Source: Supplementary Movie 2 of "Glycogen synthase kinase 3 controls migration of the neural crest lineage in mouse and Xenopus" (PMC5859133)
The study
The authors use drugs in Xenopus laevis embryos and explants, and drugs and gene deletions in mouse, to ask what GSK3 does in neural crest cells, an embryonic cell population that leaves the edge of the neural plate. They also study neuroblastoma cell lines.

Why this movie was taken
It is the drug-treated half of a pair; Supplementary Movie 1 is the untreated control. Embryos were injected at the two-cell stage with mRNA encoding LifeAct-GFP (green), a probe that binds filamentous actin; unbound probe can also give diffuse signal in the cell. Neural crest was dissected at stage 17, placed on fibronectin and cultured for 8 h in the GSK3 inhibitor BIO before imaging. The movie description gives 0.5 µM BIO; the methods print 0.5 mM. Single panel, one green channel, 7 frames. Frame interval, total duration and scale are not stated.

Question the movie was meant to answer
How do cells of a neural crest explant, and their actin, behave over time when GSK3 is inhibited?

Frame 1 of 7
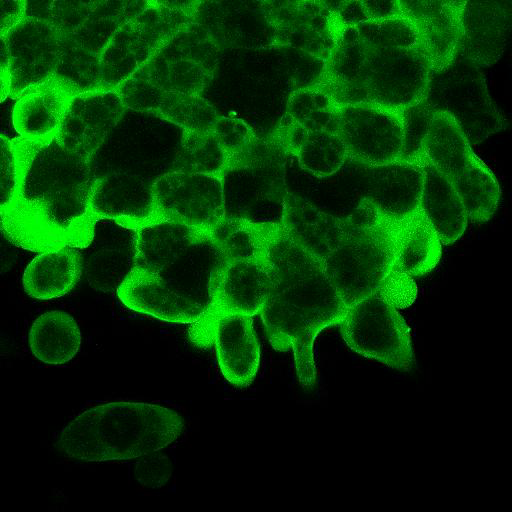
These are cranial neural crest cells from a Xenopus embryo, explanted onto fibronectin. In untreated explants described elsewhere, migratory cells switch from E- to N-cadherin, raise Rac1 activity and lamellipodia at the free edge, and disperse, partly by repelling one another on contact [PMC4552721]. GSK3 could act at several points, including β-catenin turnover, focal adhesions and the regulators that polarise actin; the movie asks what cells do when BIO blocks it.

After 8 h in the drug, most cells here remain packed in a cohesive mass, with LifeAct-GFP outlining their cortices and shared borders. Edge cells are mostly rounded or club-shaped, with smooth cortical rims instead of broad, fan-shaped lamellipodia. One extends a blunt finger, another tapers outward, and a faintly labelled one is angular with a concave free edge, so protrusion and spreading are not abolished. Smooth, evenly filled knobs at the margin may be blebs, or rounded cells cut by the focal plane. Only a few cells lie free: one spherical, and one spindle-shaped with a dark nucleus, probably partly spread. Small dark inclusions are probably yolk platelets, which exclude the probe. Brightness varies with inherited mRNA and cell thickness, so the brightest patches need not be F-actin, and dark polygonal patches, which still carry some signal, may be low-expressing cells and need not be gaps. Thin lamellae at the substrate could lie below this plane. Motility cannot be judged yet.

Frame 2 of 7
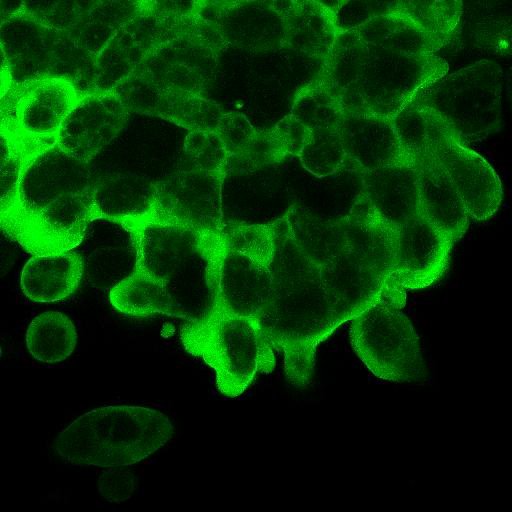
The explant's edge is active, but the activity remodels cell shape without dispersing the cells. The blunt finger has become shorter and broader, and the margin beside it has straightened into a smooth, LifeAct-rich band. This suggests a contractile actomyosin cortex pulling the edge taut, though myosin is not labelled and the band could belong to one cell or several. The club-shaped neighbour has grown lobed, with rounded knobs around it, while the large knob farther along the margin has shrunk. Such turnover favours blebs over static rounded cells, although a focal shift could contribute.

The tapered cell has opened a gap along part of its border with the mass, so contacts can still loosen locally; it appears to remain attached near the shrunken knob. The free spherical and spindle-shaped cells have barely moved, which fits poor traction or polarity under BIO, but the frame interval is unknown. Interior cells stay packed with largely the same neighbours.

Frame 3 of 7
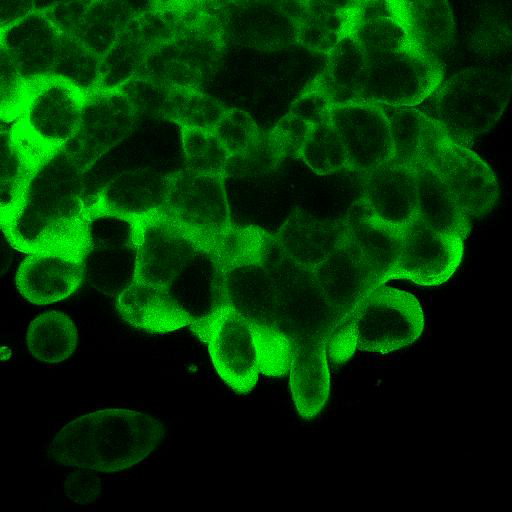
The edge cells keep pushing out and pulling back, but this gains the explant little ground. The finger that had shortened is now longer than before, a blunt tongue of cytoplasm continuous with a cell in the mass and lined by LifeAct along its sides and tip. That shape fits a pressure-driven lobe that has rebuilt its cortex better than a flat Rac-type lamellipodium. Its tip was blurred earlier, so part of the apparent shortening may have been focus. The actin-rich band beside it has faded, perhaps because cortical tension relaxed there.

The tapered cell has lost its point and rounded up, and its hold on the mass has shifted: it meets the mass on the side toward the finger, while a dark cleft has opened at the end that had stayed attached. It probably held little traction on the fibronectin and keeps only a partial contact with its neighbours. The faintly labelled angular edge cell is also losing its corners and now tapers to a narrow contact with the mass. The club-shaped cell has smoothed into an oval, the knob beside it has swollen, and a bright, evenly filled knob has appeared beside the formerly tapered cell, consistent with bleb-like turnover. The free sphere stays put and the spindle cell barely shifts; no new cell has clearly left.

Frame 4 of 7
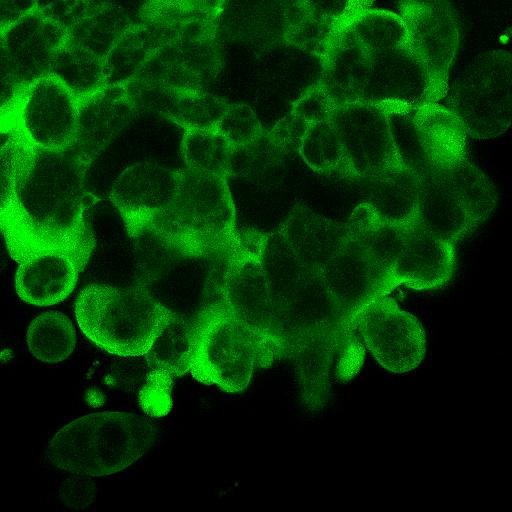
The explant's margin goes through its largest reshaping so far, through rounding and blebbing, and the mass still does not disperse. Between the free sphere and the club-shaped cell, a flattened edge cell is replaced by a large round profile with a thick LifeAct-rich crescent on its outer side, probably the same cell swelling outward. Beside it a small cell with dark inclusions has come into view, carrying an evenly filled knob on a neck, with small separate globules nearby. This fits large blebs, some perhaps pinching off, and raises the possibility of cell damage or death, though no death marker is present and drifting debris could contribute. The knob's even signal may be unbound probe in cytoplasm rather than dense F-actin.

The faintly labelled edge cell that began angular is now a smooth ball resting against the mass, so it has lost its spread shape, and a bright, evenly filled bulge has appeared on the margin beside it. The knob between the club cell and the finger has broken into smaller ones, supporting bleb turnover. The finger has dimmed and blurred, so its length changes may largely reflect focus. The free sphere and spindle cell remain almost stationary, consistent with weak directed motility under BIO.

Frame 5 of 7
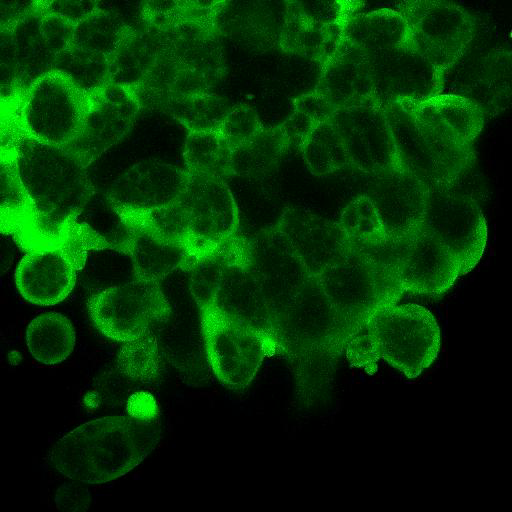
The edge cells change places locally, but the explant still does not disperse. The cell that swelled at the margin has shrunk back into a smaller, notched profile, and its outer LifeAct-rich crescent has thinned, as if the swollen side had retracted. Between it and the club-shaped cell, which has drawn into a teardrop, a faintly labelled cell now pushes a rounded front out past the margin. It is probably the dark, wedge-shaped cell that lay just inside, squeezed or extending outward, so the dark space there is filled by a cell.

Below the notched cell lies a blurred, grainy body, probably the small inclusion-bearing cell, displaced by about two-thirds of the free sphere's diameter. Its former necked knob is now a separate sphere beside the spindle cell, strengthening the case for pinching off, unless the neck left the focal plane. The knob beside the formerly tapered cell has become a cluster of small ones, more bleb-like turnover.

Deeper in, a brightly labelled cell sends an angular, concave-edged process over a faintly labelled neighbour toward the cells beyond. Its shape suggests adhesion under tension, so BIO-treated cells can still spread locally. The free sphere remains in place and the spindle cell shifts only slightly.

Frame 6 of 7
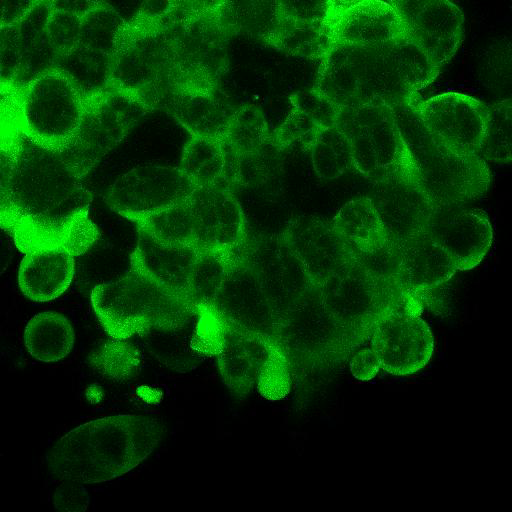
The edge cells extrude and reabsorb cytoplasm faster than they gain ground. On the teardrop-shaped cell, the small knob has ballooned into a smooth club, and a second bright, blunt lobe now sits against its opposite flank, though it may belong to a neighbour. Both are filled almost evenly, as expected for cytoplasm carrying unbound probe into pressure-driven blebs; dense F-actin remains possible. On the formerly tapered cell, now rounder, the cluster of small knobs has given way to one rimmed sphere, consistent with a bleb rebuilding its cortex.

The notched cell has broadened along the margin, keeping its outer LifeAct-rich crescent, and now covers part of the faintly labelled cell, whose rounded front still shows beneath it. The grainy, inclusion-bearing body has moved a little farther from where it first appeared, toward the free sphere. With no visible lamellipodium, it looks more like a loosely attached cell or fragment displaced by its neighbours than a migrating cell. Deeper in, the angular process has withdrawn to a blunt lump, so any adhesion it made was short-lived. The separate sphere beside the spindle cell has shrunk into an irregular body, more like a cell fragment than a migrating cell, though focus may contribute. The free sphere and spindle cell still barely move.

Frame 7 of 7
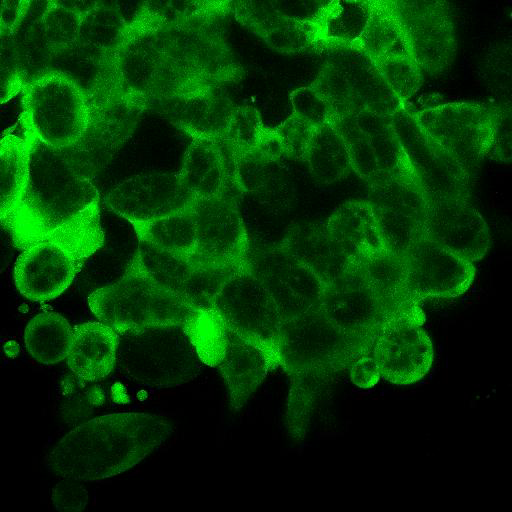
The edge cells trade rounded blebs for tapered shapes, and the explant ends the movie cohesive apart from a small round cell at its edge. The smooth club on the teardrop cell has collapsed into an angular, LifeAct-rich corner, consistent with bleb retraction, while the bright neighbouring lobe has broadened. The teardrop cell and the dim finger now end in points, suggesting local adhesion under tension, although focus may contribute. Deeper in, the bright cell has spread again into an angular shape, so its spreading is repeatedly lost and regained.

The notched cell has lost most of its crescent, and the faintly labelled cell below it now shows a broad, smooth, convex front beyond the margin, without a visible lamellipodium. A rimmed round cell with dark inclusions now touches the free sphere. It is probably the grainy body, back in focus, that first appeared at the margin, so a small round cell seems to have separated from the mass. It shows no spread or polarised shape, so passive displacement after weak adhesion is likelier than crawling. More small globules lie around it, so fragmentation or toxicity remains possible.

The free sphere and spindle cell have hardly moved. Under BIO, actin remodelling persists without productive dispersal; attributing that to GSK3 needs more than this drug, since BIO also inhibits JAK kinases [PMC13025603].

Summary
Neural crest cells disperse by weakening cell junctions, gripping fibronectin and polarising actin into forward protrusions. In this BIO-treated explant the actin cortex stayed active, but the mass remained largely cohesive. Times can be given only as frames, since the interval is unknown.

In frame 1, LifeAct-GFP outlined packed cells, with mostly rounded cells at the margin. Through frames 2 and 3, a blunt finger shortened and lengthened again, partly perhaps through focus, while the tapered edge cell rounded up and shifted its contact with the mass. A faintly labelled angular edge cell rounded into a ball by frame 4. In frame 4 another margin cell swelled and a small inclusion-bearing cell appeared carrying a necked knob; by frame 5 the swollen cell was notched and the knob separate. From frame 5 a faintly labelled cell pushed a rounded front past the margin. The small cell, if correctly followed, lay beside the free sphere by frame 7. Blunt, evenly filled lobes enlarged in frame 6, and some edge cells became tapered or angular in frame 7. These changes fit blebbing and cortical contraction with brief adhesion, although myosin and adhesions were not labelled. Isolated globules were present by frame 2 and became more numerous from frame 4. The free sphere and spindle cell hardly moved.

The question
The movie answers partly. After BIO, edge cells repeatedly round, bleb, extend blunt processes and retract, but gain little ground; frames 1, 3, 4, 6 and 7 show this. LifeAct-GFP stays mainly at cortices and shared borders, and no sustained broad, fan-shaped lamellipodium is visible. The bright, evenly filled lobes may contain unbound probe. In the paper's untreated movie, cells are flatter and more separated, with ruffled or pointed edges and fine actin fibres, and they rearrange much more: images six frames apart correlate at about 0.14, against 0.57 here, although the two frame intervals are unknown. Actin therefore remains dynamic under BIO, probably without the stable polarity or traction needed for dispersal.

The pair ties the difference to the drug in one explant each, but cannot show that it comes from losing GSK3 activity. BIO also inhibits JAK kinases [PMC13025603], and toxicity remains possible. Thin lamellae outside this plane could be missed, and without interval or scale, speeds cannot be measured.

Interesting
First, a faint sphere touching the spindle cell shifts from one end of its underside toward the other between frames 1 and 3, then stays beside it through frame 7. It could be an attached fragment, a bleb or a small rounded cell. The shift is clear, its identity is not. Membrane and nuclear labels in z-stacks would distinguish these.

Second, the small rimmed sphere on the formerly tapered cell replaces a cluster of knobs in frame 6, persists to frame 7 and then shows clear dark inclusions. It may be a bleb that rebuilt its cortex without retracting, or a separate small cell. Confidence is moderate to low; faster imaging with membrane and myosin markers, plus myosin inhibition, would test this.

Third, globules and a small inclusion-bearing cell gather near the free sphere in frames 4 to 7. They may reflect dying cells, shed blebs or a weakly attached cell pushed out by neighbours, but drifting debris is possible. The untreated movie also contains bright globules and a round free body, so these need not be drug effects. Confidence in fragmentation is moderate to low. Caspase and membrane-integrity reporters across BIO doses, with washout and another GSK3 inhibitor, would separate toxicity from GSK3 loss.

